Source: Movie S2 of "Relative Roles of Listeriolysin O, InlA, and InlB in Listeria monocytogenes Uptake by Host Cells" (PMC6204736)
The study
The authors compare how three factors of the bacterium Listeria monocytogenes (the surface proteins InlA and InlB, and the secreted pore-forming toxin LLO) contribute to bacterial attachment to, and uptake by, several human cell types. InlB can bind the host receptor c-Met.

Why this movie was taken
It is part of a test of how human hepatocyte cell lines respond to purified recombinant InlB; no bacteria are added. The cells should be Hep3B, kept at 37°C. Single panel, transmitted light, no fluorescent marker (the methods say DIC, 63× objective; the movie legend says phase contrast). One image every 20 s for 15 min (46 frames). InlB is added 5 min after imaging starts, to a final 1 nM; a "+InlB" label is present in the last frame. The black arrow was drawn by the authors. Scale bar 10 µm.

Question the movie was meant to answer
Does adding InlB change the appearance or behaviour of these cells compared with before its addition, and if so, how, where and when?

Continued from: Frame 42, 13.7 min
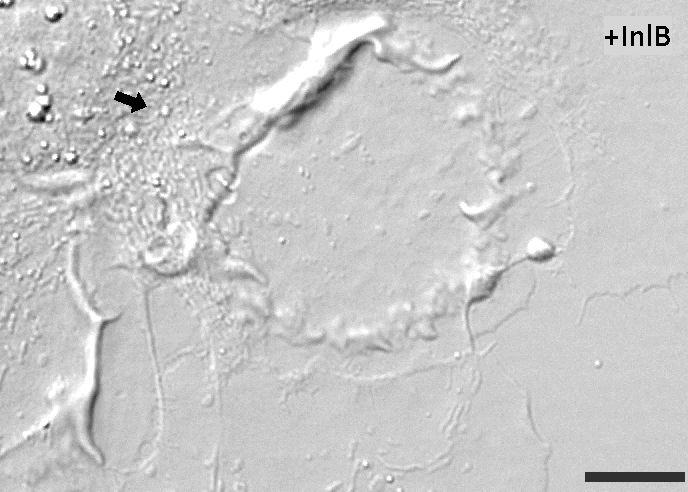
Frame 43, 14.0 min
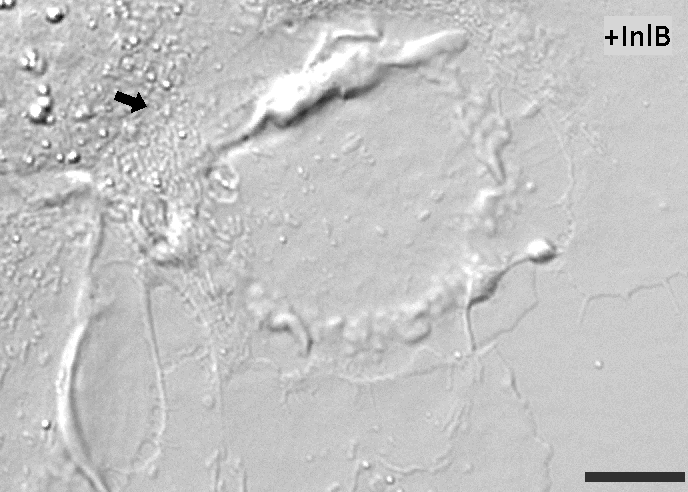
The cells pull the dorsal ruffle back into one stretch about 30 µm long, partly reversing the redistribution at 13.7 min. The hooked far-margin fold is replaced by a sheet continuous with the main wall, whose base is now jagged, while a slender second fold stands just outside it. Probably Arp2/3-driven assembly is advancing unevenly along the base and has opened a second site there.

The narrow crest nearer the strands withdraws from over the two-lobed body and now meets the thick cytoplasm beside it. The body is left exposed in the same place, so it is separate from that crest; a vesicle or stationary surface cup both remain possible.

The ring I called a good macropinocytic-cup candidate crumples within 20 s with no clear vacuole left, favouring a cup that failed to close.

On the neighbouring side, the slender fold smooths and bows away from the lamella, perhaps under changed tension. The crescent by the strands vanishes as a hooked fold rises along the basal margin, so ruffles keep changing site.

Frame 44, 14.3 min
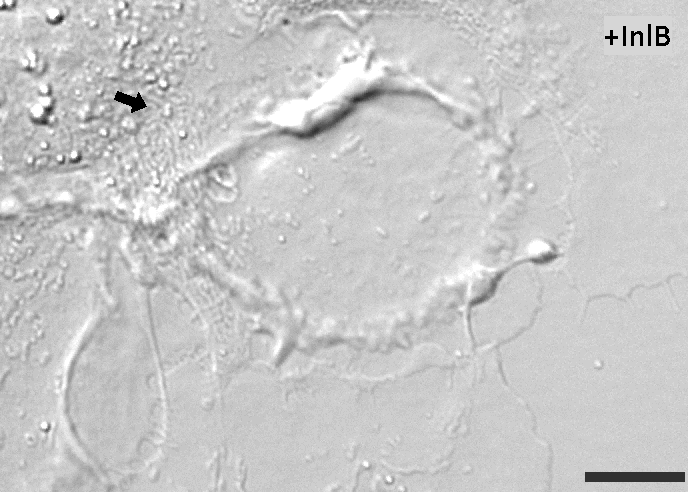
The cells draw the broken ring of dorsal ruffles closer to closure, and inward. The far-margin sheet disappears from its outer position, and the main wall now continues as a slender crest curving about 4–8 µm farther inward, toward the bumps on the opposite side. At its other end a broad, low fold reaches the thick cytoplasm. Basal bumps, the hooked fold and a new stretch by the strands link into a low scalloped ridge. The outline, roughly 35 by 27 µm, increasingly resembles the circular dorsal ruffles that growth factors induce in other cells, but its height is uneven. The smooth area it encloses, about 570 µm² at 13.0 min, is now about 440 µm², so the ring is contracting, mostly on the wall side; fresh Arp2/3-driven assembly farther in and collapse of the outer folds could together produce this.

The second site I proposed outside the wall did not last: its fold is reduced to short tufts. The two-lobed body stays put as the broadened fold passes beside it, still without visible sealing.

On the neighbouring side, the bowed fold thins and breaks at its upper end, while a beaded ridge spreads along the granular cytoplasm's border.

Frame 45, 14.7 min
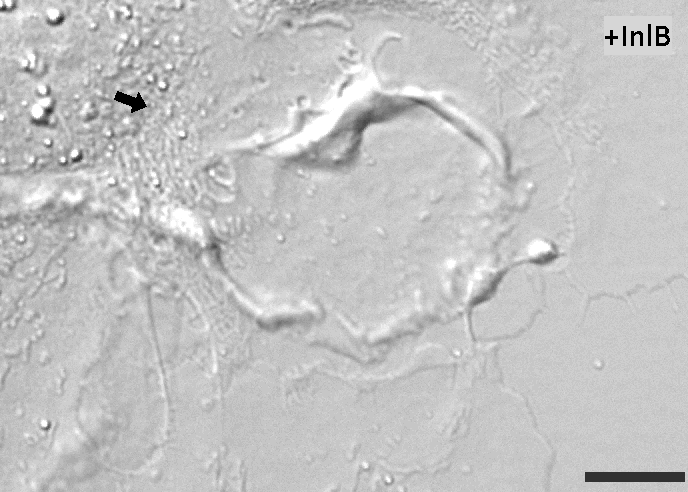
The cells build the low parts of the ring into steeper walls while the ring goes on contracting, making the circular-dorsal-ruffle reading more convincing nearly ten minutes after InlB. The scalloped ridge beside the strands becomes a continuous fold about 19 µm long, and the far-margin crest thickens and extends along its curve. Both rise close to where low ridges already stood, so fresh Arp2/3-driven assembly probably raises them. The smooth area inside is down to about 410 µm², partly because the main wall leans over it.

Closure is still incomplete: the main wall's end pulls back about 4–5 µm from the thick cytoplasm, leaving a gap by the two-lobed body, and only bumps span part of the opposite side. The wall's middle drops a scalloped flap over the lamella, framing a pocket about 6 µm wide, while a slender curl projects outward. The pocket could be a macropinocytic cup, but is open. The two-lobed body remains stationary.

On the neighbouring side, the bowed fold flattens and the beaded ridge blurs into low bumps, so ruffling there subsides as it strengthens around the lamella.

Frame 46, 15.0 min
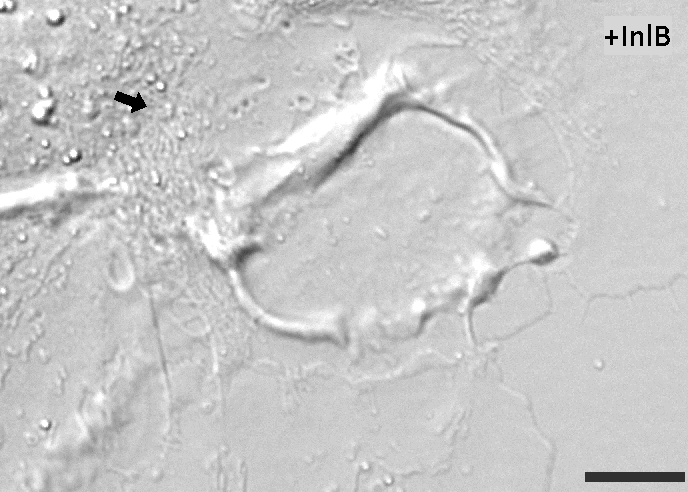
The cells bring the dorsal ring to its most complete and smallest outline yet, ten minutes after InlB. The flap over the lamella is drawn into a steep, straight wall, and a lower sheet extends it past the two-lobed body. Small folds now bridge most of the gap to the fold by the strands, which smooths into an arc with an inward spur. The far-margin crest also lengthens, ending about 4 µm from the outer lobe. Probably fresh Arp2/3-driven assembly joins the segments as tension straightens them; the basal side remains low and beaded. The smooth area inside is now about 350 µm², roughly 40% less than at 13.0 min, mainly because the wall has moved in over the lamella. Such contraction precedes collapse and macropinosome formation in other cells (PMC5481797), but the recording ends first.

The flap's pocket leaves no clear vacuole, and an oval loop about 3–4 µm long beside the strands is only a possible cup, so uptake stays unproven.

On the neighbouring side, the ridge rises again as a tall fold, so its subsidence at 14.7 min was temporary. Sustained, widespread ruffling far above baseline supports an InlB response, although this movie lacks a buffer-addition control.

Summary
These cells, probably Hep3B, carry a thin, flexible lamella whose surface is shaped by cortical actin. In other cells, InlB activates c-Met, PI3-kinase, Rac and Arp2/3, and the same pathway probably acts here. Before InlB, organelles jostled and one border ruffled in two short rounds, peaking at about 2.0 and 4.0 min, while most of the lamella stayed smooth. Just over a minute after addition (between 4.7 and 5.0 min), previously stable margins began remodelling (6.0–6.3 min). Dorsal folds appeared at 6.7–7.0 min and merged into a wall about 23 µm long by 8.3 min. On the arrow side the wall moved outward until about 11 min, curving around the lamella, then retreated while repeatedly toppling, splitting and rebuilding; it briefly reached about 40 µm at 12.7 min. Elsewhere the surrounding low folds crept inward. From 13.0 to 15.0 min the folds linked into a nearly complete ring and contracted, the smooth area inside falling from about 570 to 350 µm². This expansion and contraction resembles a circular dorsal ruffle. Separate ruffles rose and fell on neighbouring granular cytoplasm across the strands. Cup-like pockets formed, and one persisted, but none visibly sealed.

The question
Yes, the cells' appearance and behaviour change after InlB. Small margin changes begin within about 1–1.7 min, strong dorsal ruffling within 2–3 min, and activity persists to the end. It is concentrated around the thin lamella and on adjacent granular cytoplasm, while the lamella's centre stays comparatively smooth. Comparing 0.0 and 4.3 min with 8.3, 11.0, 13.0 and 15.0 min shows ruffles that are taller, longer and more widespread than baseline. The movie answers clearly what changed, where and roughly when, but only partly whether InlB caused it: weak ruffling pre-existed, defocus hides 5.0–5.3 min, and there is no buffer control or c-Met readout. In the companion movies of HepG2, PLC5 and Huh7 cells, ruffles also strengthen after InlB without comparable loss of focus, which supports a response, though those movies lack a buffer control too.

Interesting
First, the ring forms from separate folds around a smooth, organelle-poor area, then contracts. The other three lines ruffle mainly at free edges. This matches work in which EGF or insulin induced circular dorsal ruffles in Hep3B but not HepG2 or Huh7, needing PI3-kinase β (PMC9264614). InlB may tap the same readiness. Moderately sure; image F-actin and a PIP3 sensor together, then inhibit PI3-kinase β.

Second, two pockets outlasted the folds that formed them: one stayed in place from 8.0 min to the end, the other from 8.7 to 11.3 min before vanishing within 20 s. Their rims are shaded opposite to folds and droplets, as fluid-filled hollows would be, so they are better macropinosome candidates than the ring at 13.7 min, which crumpled at once. Low confidence in sealing, which transmitted light cannot show; add fluorescent dextran with InlB, with and without a macropinocytosis inhibitor.

Third, the response is mainly dorsal: the jagged edge beyond the two-lobed fold scarcely moves from 0.0 to 15.0 min, while walls rebuild within 20 s. Actin activity may be directed to the upper surface rather than to spreading, although that edge may belong to another cell. Moderately sure of the contrast, less of its cause; map surface c-Met and active Rac in three dimensions, with a membrane label to assign the edges.

